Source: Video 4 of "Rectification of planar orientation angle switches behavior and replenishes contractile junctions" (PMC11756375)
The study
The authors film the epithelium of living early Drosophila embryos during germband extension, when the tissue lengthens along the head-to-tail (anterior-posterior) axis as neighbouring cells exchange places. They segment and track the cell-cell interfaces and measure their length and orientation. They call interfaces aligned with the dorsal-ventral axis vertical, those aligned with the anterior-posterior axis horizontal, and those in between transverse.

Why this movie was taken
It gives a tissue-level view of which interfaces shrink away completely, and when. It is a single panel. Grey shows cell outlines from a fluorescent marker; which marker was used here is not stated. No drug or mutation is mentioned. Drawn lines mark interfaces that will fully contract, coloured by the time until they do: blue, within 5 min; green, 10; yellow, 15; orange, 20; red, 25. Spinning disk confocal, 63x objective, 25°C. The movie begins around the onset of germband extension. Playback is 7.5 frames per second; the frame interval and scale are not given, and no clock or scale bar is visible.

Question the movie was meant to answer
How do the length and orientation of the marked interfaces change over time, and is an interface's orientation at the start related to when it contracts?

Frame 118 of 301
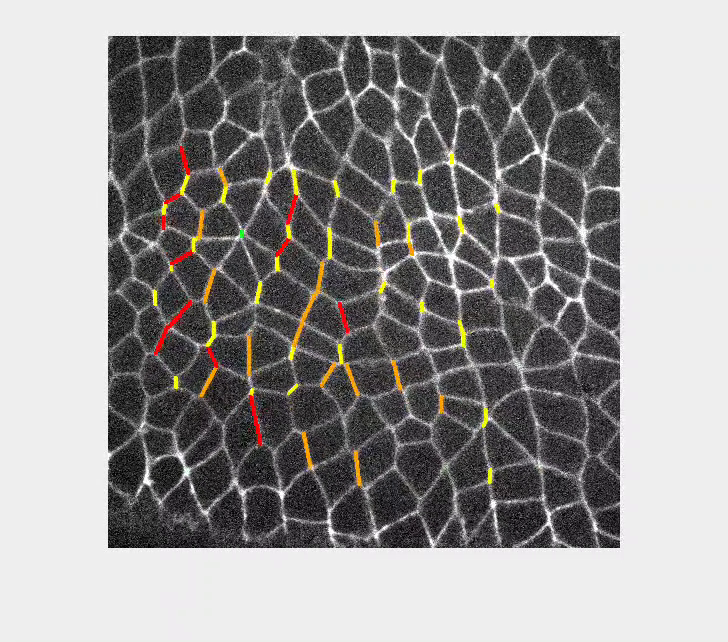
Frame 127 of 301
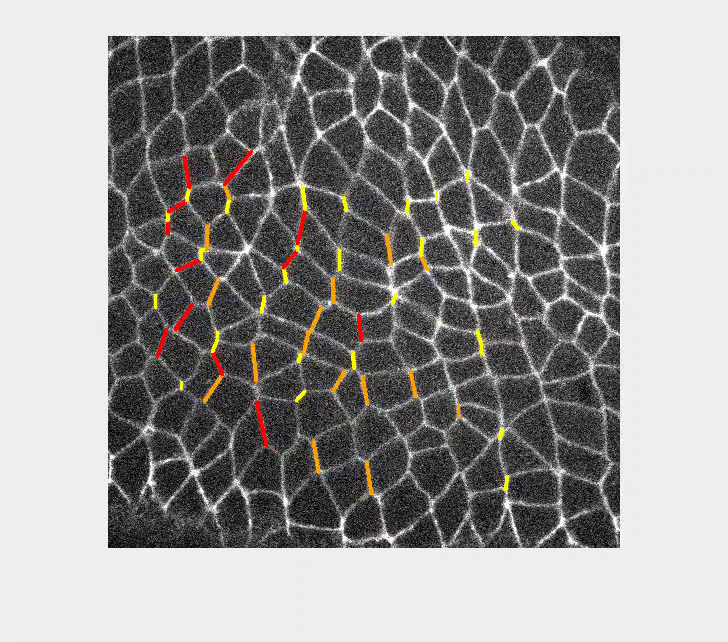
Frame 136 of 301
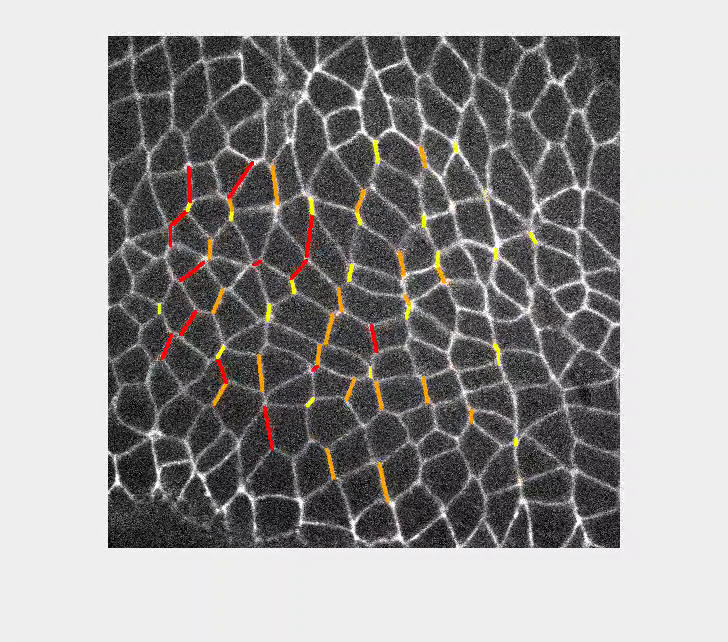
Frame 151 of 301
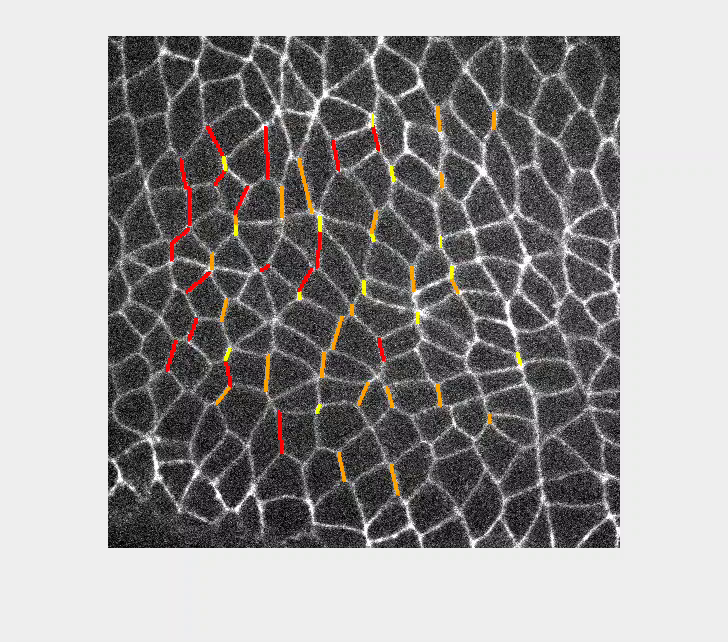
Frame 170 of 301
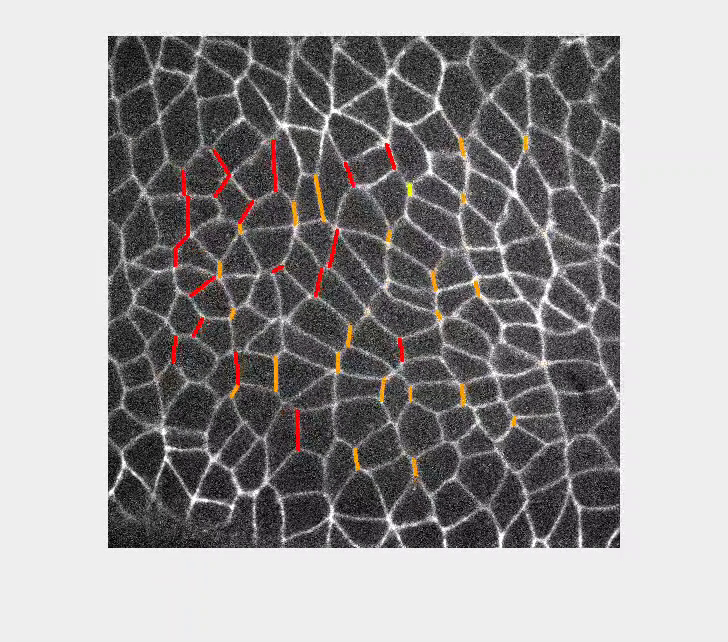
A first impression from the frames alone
A collapsed junction stays a rosette, opens a tiny nearly horizontal contact, and that contact is lost again. The 10-minute interface here is last marked at frame 118. Several outlines still meet at one point at frames 127-129. From about frame 136 a tiny, strongly tilted contact is marked at the same vertex; it stays small and is absent by frame 188. At the inferred 5 s per frame, the vertex remains compact for nearly 6 minutes. The new contact lies close to the direction expected of a productive exchange product, yet it belongs to the 25-minute loss class. This may be a resolution that fails to elongate, rather than the simple sequence of collapse then growth. The mark is near the segmentation limit, although its repeated detection argues against single-frame noise.

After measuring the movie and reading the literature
Six-cell rosette resolves through one growing contact
In one rosette of six cells, the meeting point opened within about a minute into two tiny contacts; one grew into the expected new cell boundary, while its neighbour stayed tiny, faded into a four-cell corner and reappeared.

Limits first: this is one rosette in one embryo, seen with an outline marker at a few original pixels. No junction or vertex marker is available, so cause and junction behaviour are untested, and no other opened movie (0 of 2) contains such an event.

During germband extension, vertical cell contacts shrink to a point and horizontal ones grow out. When stacked vertical contacts shrink together, many cells meet in a rosette. The first reader suspected that one rosette stayed stuck, opened a tiny contact and lost it.

The marks are real. The green line ends at frame 118, six outlines meet at 121-130, and a short red line sits there from 135 to about 185. Frames are 5 s apart.

Following the cells changes the story. Two vertical contacts of the left-hand cell vanish by about frame 131. The top cell then meets both the lower-middle and the lower-right cell. The first contact grows from 5 to about 30 pixels, under all five segmentation settings: the ordinary horizontal product. The second, the red one, stays short and is tilted about 33 degrees. Full collapse lasted about one minute, not six.

The drawn line could itself bias segmentation, so I relied on frames without it. The short contact exceeds the opposite diagonal in 4 of 4 sampled frames at 131-134 and 5 of 5 at 186-200, so it outlasts its mark. It is unresolved at 228-245, where the diagonal is slightly ahead in 4 of 6 frames by 2-3 pixels, which counts against a simple picture and leaves a brief swap possible. It is ahead again in 6 of 6 frames at 246-263 and 10 of 10 at 271-299. The mark also returns at 264-266, explaining why it is red (20-25 min) although it vanished at 15.4 min.

So one of two new contacts failed to elongate, but the rosette resolved; 'lost again' describes the mark more than the contact.

The source draws this mark. Its Fig 2A/S2A shows an interface that starts small and near-horizontal, then rotates and contracts, and Methods warn of pixel noise; nothing I read discusses this rosette. The nearest paper, on Sidekick, already describes separate vertices in rosette centres joined by very short contacts that shorten and lengthen, and proposes successive exchanges (PMC6894751). Collapse of newborn contacts after ablation (PMC4775222) and reversible exchange in the notum (PMC5703647) are also known. What is left is one example of unequal siblings, and a caution that a mark's last appearance near the resolution limit need not be loss of contact. Interest is low.

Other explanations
1) Stalled or failed resolution (first reader): true of T-D, false for the rosette, since T-C grows to about 30 px. 0.07 as the main account.
2) Old edge detected again: unlikely, T-D averages 0.1 px at 72-118.
3) Segmentation artefact on one continuous multi-way point: unlikely at 131-200, where overlay-free frames favour T-D and two vertices are visible; plausible for 201-245. 0.06.
4) Mark loss at 185 is only tracking loss: largely right for 186-200, where T-D is still about 4 px; it is part of the best account.
5) A reversible second exchange, T-D to C-E and back, at about 201-245: C-E reaches 2-3 px, at the noise level; cannot be excluded. 0.07.
6) Rotation then contraction of a newborn contact, as in the source's Fig 2A: T-D is transverse, but it never first grew to several um. Compatible in direction, not in size.
7) Focus or splice: image character changes only at 66-68, before the event.

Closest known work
Nearest: PMC6894751 (Sidekick, 2019; opened). Rosette centres hold separable tricellular vertices with very short junctions that shorten and elongate; rosettes may resolve through successive T1s (representative of 6 rosette events). Same tissue and behaviour, better marker and resolution. Left as new: only one example of unequal sibling contacts, and a caution about marks near the detection limit.
PMC4775222 (2016; opened): new contacts from multicellular vertices; onset set at 1 um; after ablation of dorsal/ventral cells 3 of 5 collapsed back within 1 min; cytochalasin D vertices persist 10-40 min. Perturbed tissue, unlike here.
PMC5703647 (2017; opened): reversible neighbour exchange in the fly notum, contrasted with germband extension.
PMC11500814 (opened): model of stalled and reversible fourfold vertices; cites long-lived ones in fly axis elongation.
PMC6037471: title and abstract only.
PMC11756375: the source.

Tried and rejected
Automatic count of marks that vanish before their colour window: 15 of 116 chains were flagged, this one included, but touching same-colour marks merge and make most uninterpretable, so I make no claim on frequency. A first robustness run returned nothing; a smaller one worked. My earlier statements that T-D never exceeds about 10 px and C-E never exceeds 3 px were withdrawn: both depend on how the drawn line is treated. Splice check: only 66-68. Pixel size is only approximate, so lengths are in movie pixels; DV axis offset unknown, so angles are to the image.

